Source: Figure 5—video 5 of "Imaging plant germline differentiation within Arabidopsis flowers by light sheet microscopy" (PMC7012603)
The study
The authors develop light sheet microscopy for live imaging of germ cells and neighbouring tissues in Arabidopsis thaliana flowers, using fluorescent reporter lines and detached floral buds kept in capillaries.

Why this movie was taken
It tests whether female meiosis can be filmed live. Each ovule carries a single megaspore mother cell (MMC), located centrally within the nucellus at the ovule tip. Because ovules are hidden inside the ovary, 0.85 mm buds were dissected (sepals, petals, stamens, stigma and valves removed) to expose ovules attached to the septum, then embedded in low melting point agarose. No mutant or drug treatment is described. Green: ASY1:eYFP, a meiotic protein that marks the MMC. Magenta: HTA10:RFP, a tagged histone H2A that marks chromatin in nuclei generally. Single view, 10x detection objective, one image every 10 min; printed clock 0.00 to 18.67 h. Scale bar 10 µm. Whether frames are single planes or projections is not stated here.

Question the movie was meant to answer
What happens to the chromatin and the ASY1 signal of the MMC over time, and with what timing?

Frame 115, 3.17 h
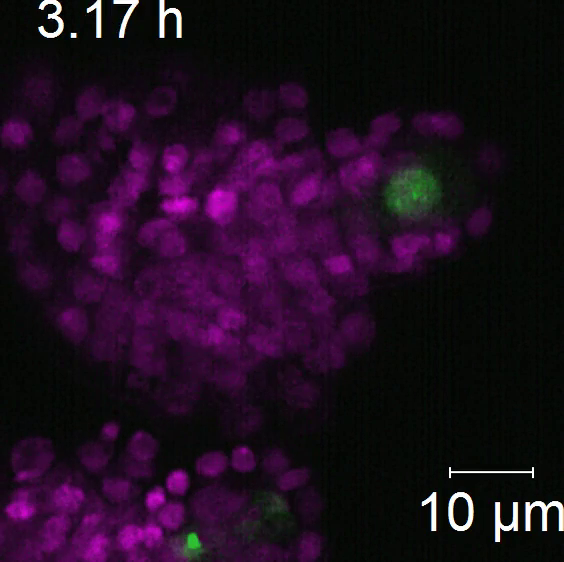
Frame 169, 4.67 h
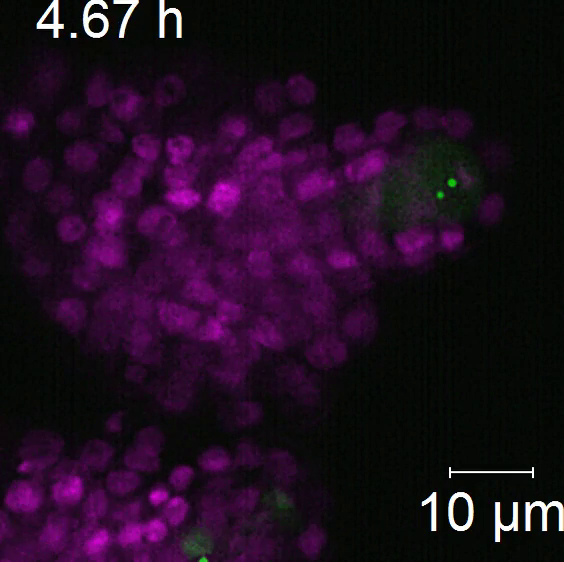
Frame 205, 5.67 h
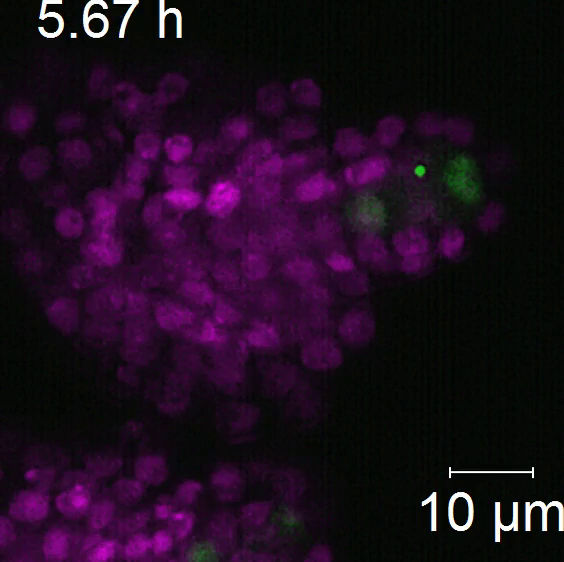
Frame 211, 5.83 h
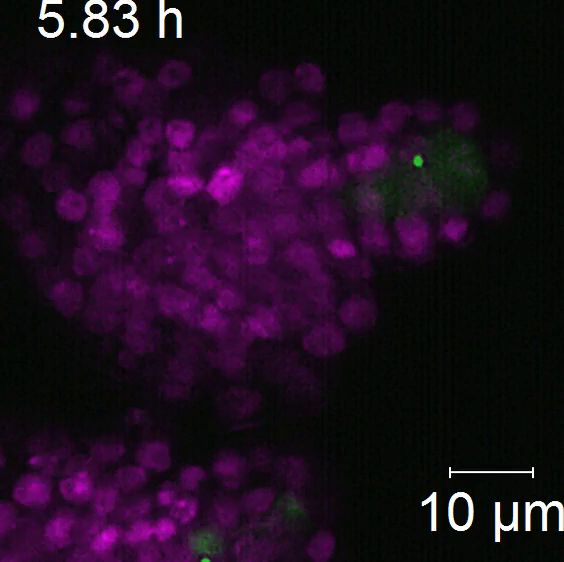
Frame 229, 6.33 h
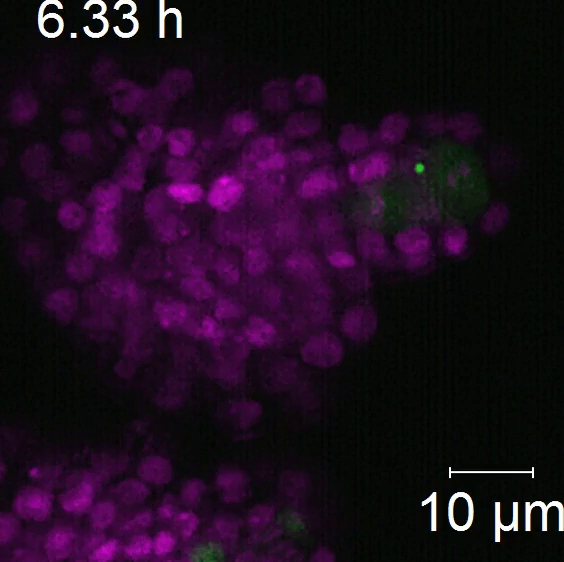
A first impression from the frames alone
ASY1 points in the late-prophase nucleus give compact foci that become one and are never re-imported. Seen: bright points stand out in the intact nucleus from about 2.83 h. One or two sharp foci remain when the rest of ASY1 spreads at 3.67 h, two become one by about 4.83 h, and the spot stays outside the nuclei while diffuse ASY1 re-enters them twice. It persists as a streak or sliver until about 12.8 h. Inference: part of the ASY1 removed from axes may condense into an insoluble or liquid-like body that nuclear import excludes, perhaps a route for clearing axis protein. Becoming one spot suggests fusion. The background mentions no such body, and a tag-driven aggregate is a real alternative.

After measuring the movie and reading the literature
Leftover meiotic axis protein clumps into one dot
In one filmed Arabidopsis ovule, tagged ASY1 leaving the meiotic chromosomes leaves one or two compact dots that settle as a single clump in the cytoplasm, while the rest of the ASY1 goes back into nuclei after each division; the paper already reports similar ASY1 clumps in male cells and pictures this one without comment.

What could not be tested comes first. There is one complete ovule, no untagged ASY1, no marker for the clump's composition, and a partial, display-capped projection. Cause, physical state and function are therefore open.

What is seen: at the end of female prophase, ASY1 leaves the chromosome axes. Most spreads through the cell, but some is left as very compact dots. Nuclear points brighten from about 2.83 h, and at 3.67 h a round dot lies beside condensed chromosomes. I could not track one into the other. Two dots are plain at 4.67 h and one at 4.83 h, and the dot is single in 21 of 21 time points to 8.17 h. Against a clean fusion, it had already looked single, elongated and double in turn, and is elongated again at 6.67 h. I put true fusion at 0.6.

The dot stays apart while diffuse ASY1 fills two nuclei, disperses, and fills four. It is too large for a nuclear pore, so no special exclusion is needed. It brightens roughly fourfold by 7-8 h, but unevenly and with capped pixels, so growth is only indicated. Between 8.0 and 8.33 h both micropylar nuclei lose about two thirds of their green and the dot about 60%, while the two chalazal nuclei do not fade. I infer a change in those two spores rather than a route that clears the dot.

A body forms in 2 of 2 ovules in the field. The second is cropped, and its body gathers from patches around a chalazal nucleus that keeps its signal, so delivery to a dying spore is not a rule. Of three other movies, one reaches the right stage, and its male cells show speckles.

The paper largely anticipates this. It states that ASY1 forms cytoplasmic aggregates after leaving chromatin, citing Armstrong 2002, and follows male speckles beyond the tetrad. Figure 5E prints the female dot in 7 of 8 panels, with two dots at anaphase I, unmarked. Fixed rye cells show ASY1 balls in late diakinesis, though these vanish by its end, so the tag may still explain the long life seen here.

What is left is a live female description: few dots becoming one, beside a pool that re-enters nuclei twice. A 2026 live study of female meiosis could not be opened and may contain it. I call it a new case of a known kind, of modest interest. The deciding test is antibody staining of untagged ASY1 in staged ovules.

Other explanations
(1) Tag- or transgene-driven aggregate, 0.3 as the main cause of size and persistence (overlaps the best explanation). For: only tagged ASY1 was imaged; much longer lived than rye balls. Against: antibody-seen rye ASY1 balls; Armstrong 2002 as cited (not opened). (2) ASY1:eYFP collecting in RNA-protein meiotic bodies, 0.1. For: Arabidopsis meiocytes contain prominent cytoplasmic speckles. Against: no ASY1 link in the passages read; untested here. (3) Two dots did not join, but one left the projected slab or lay over the other, 0.4. For: partial projection, earlier alternation and later elongation. Against: similar summed brightness before and after (12,545 and 11,791), but those values are display-capped. (4) Autofluorescent debris or plastid, 0.03. Against: appears as nuclear ASY1 disperses, in the meiotic cell, low red. (5) Imaging artefact, 0.01. Against: moves with the cell for over 8 h; its dark halo fits deconvolution sharpening of a real bright object. (6) Fading is a clearance route acting on the dot, 0.1. Against: both micropylar nuclei dim at the same time, which fits a change in those cells (leakage, proteolysis or acid quenching of YFP; inference).

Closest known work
Nearest opened: PMC7012603 (source), same ASY1:eYFP reporter, many cytoplasmic speckles in male cells lasting past the tetrad; the female dot is printed without comment. What is left as new is only the live female description: few dots becoming one, coexisting with a pool that re-enters nuclei twice, and dimming together with the micropylar nuclei. PMC6596450 (opened at passages): fixed rye meiocytes, compact ball-like ASY1 with embedded ZYP1 at late diakinesis, gone by the end of diakinesis; differs in species and lifetime. PMC6996576 (opened at passages): ASY1:GFP exclusively nuclear in wild-type male prophase, cytoplasmic in pch2; no compact body in passages read. PMC4504720 (opened at passages): passages read describe no later cytoplasmic body. PMC6559805 (opened at passages): live male meiosis with REC8 and tubulin, no ASY1 dot in passages read. PMC13284301 (opened at passages): meiotic RNA-protein bodies, other markers. Not opened: Armstrong 2002; Hu et al. 2026 on live female meiosis, seen only as a citation in a search hit (PMC13411779), which may show the same dot.

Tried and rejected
Rejected: inheritance by a doomed spore as a rule. In ovule 1 the body ends beside a micropylar nucleus that dims; in ovule 2 it lies beside a chalazal nucleus that keeps its signal (1 for, 1 against). Rejected: steady growth as a firm claim (drop at 6.17 h, jump at 6.83 h, capped pixels). Not useful: automated speckle count in male cells, which fires on round nuclei; the count fell when speckles appeared, from 25 at 51 h to 13 at 62 h, although the fine-texture/mean ratio rose from 0.14 to 0.47. That ratio was also high at first appearance of ASY1 (0.67 at 26 h, dim signal), so it supports speckles only together with the images. Checked: repeated frames, saturation, red-channel bleed, bleaching (it cannot make a new focus, and the two chalazal nuclei did not dim with the micropylar pair).

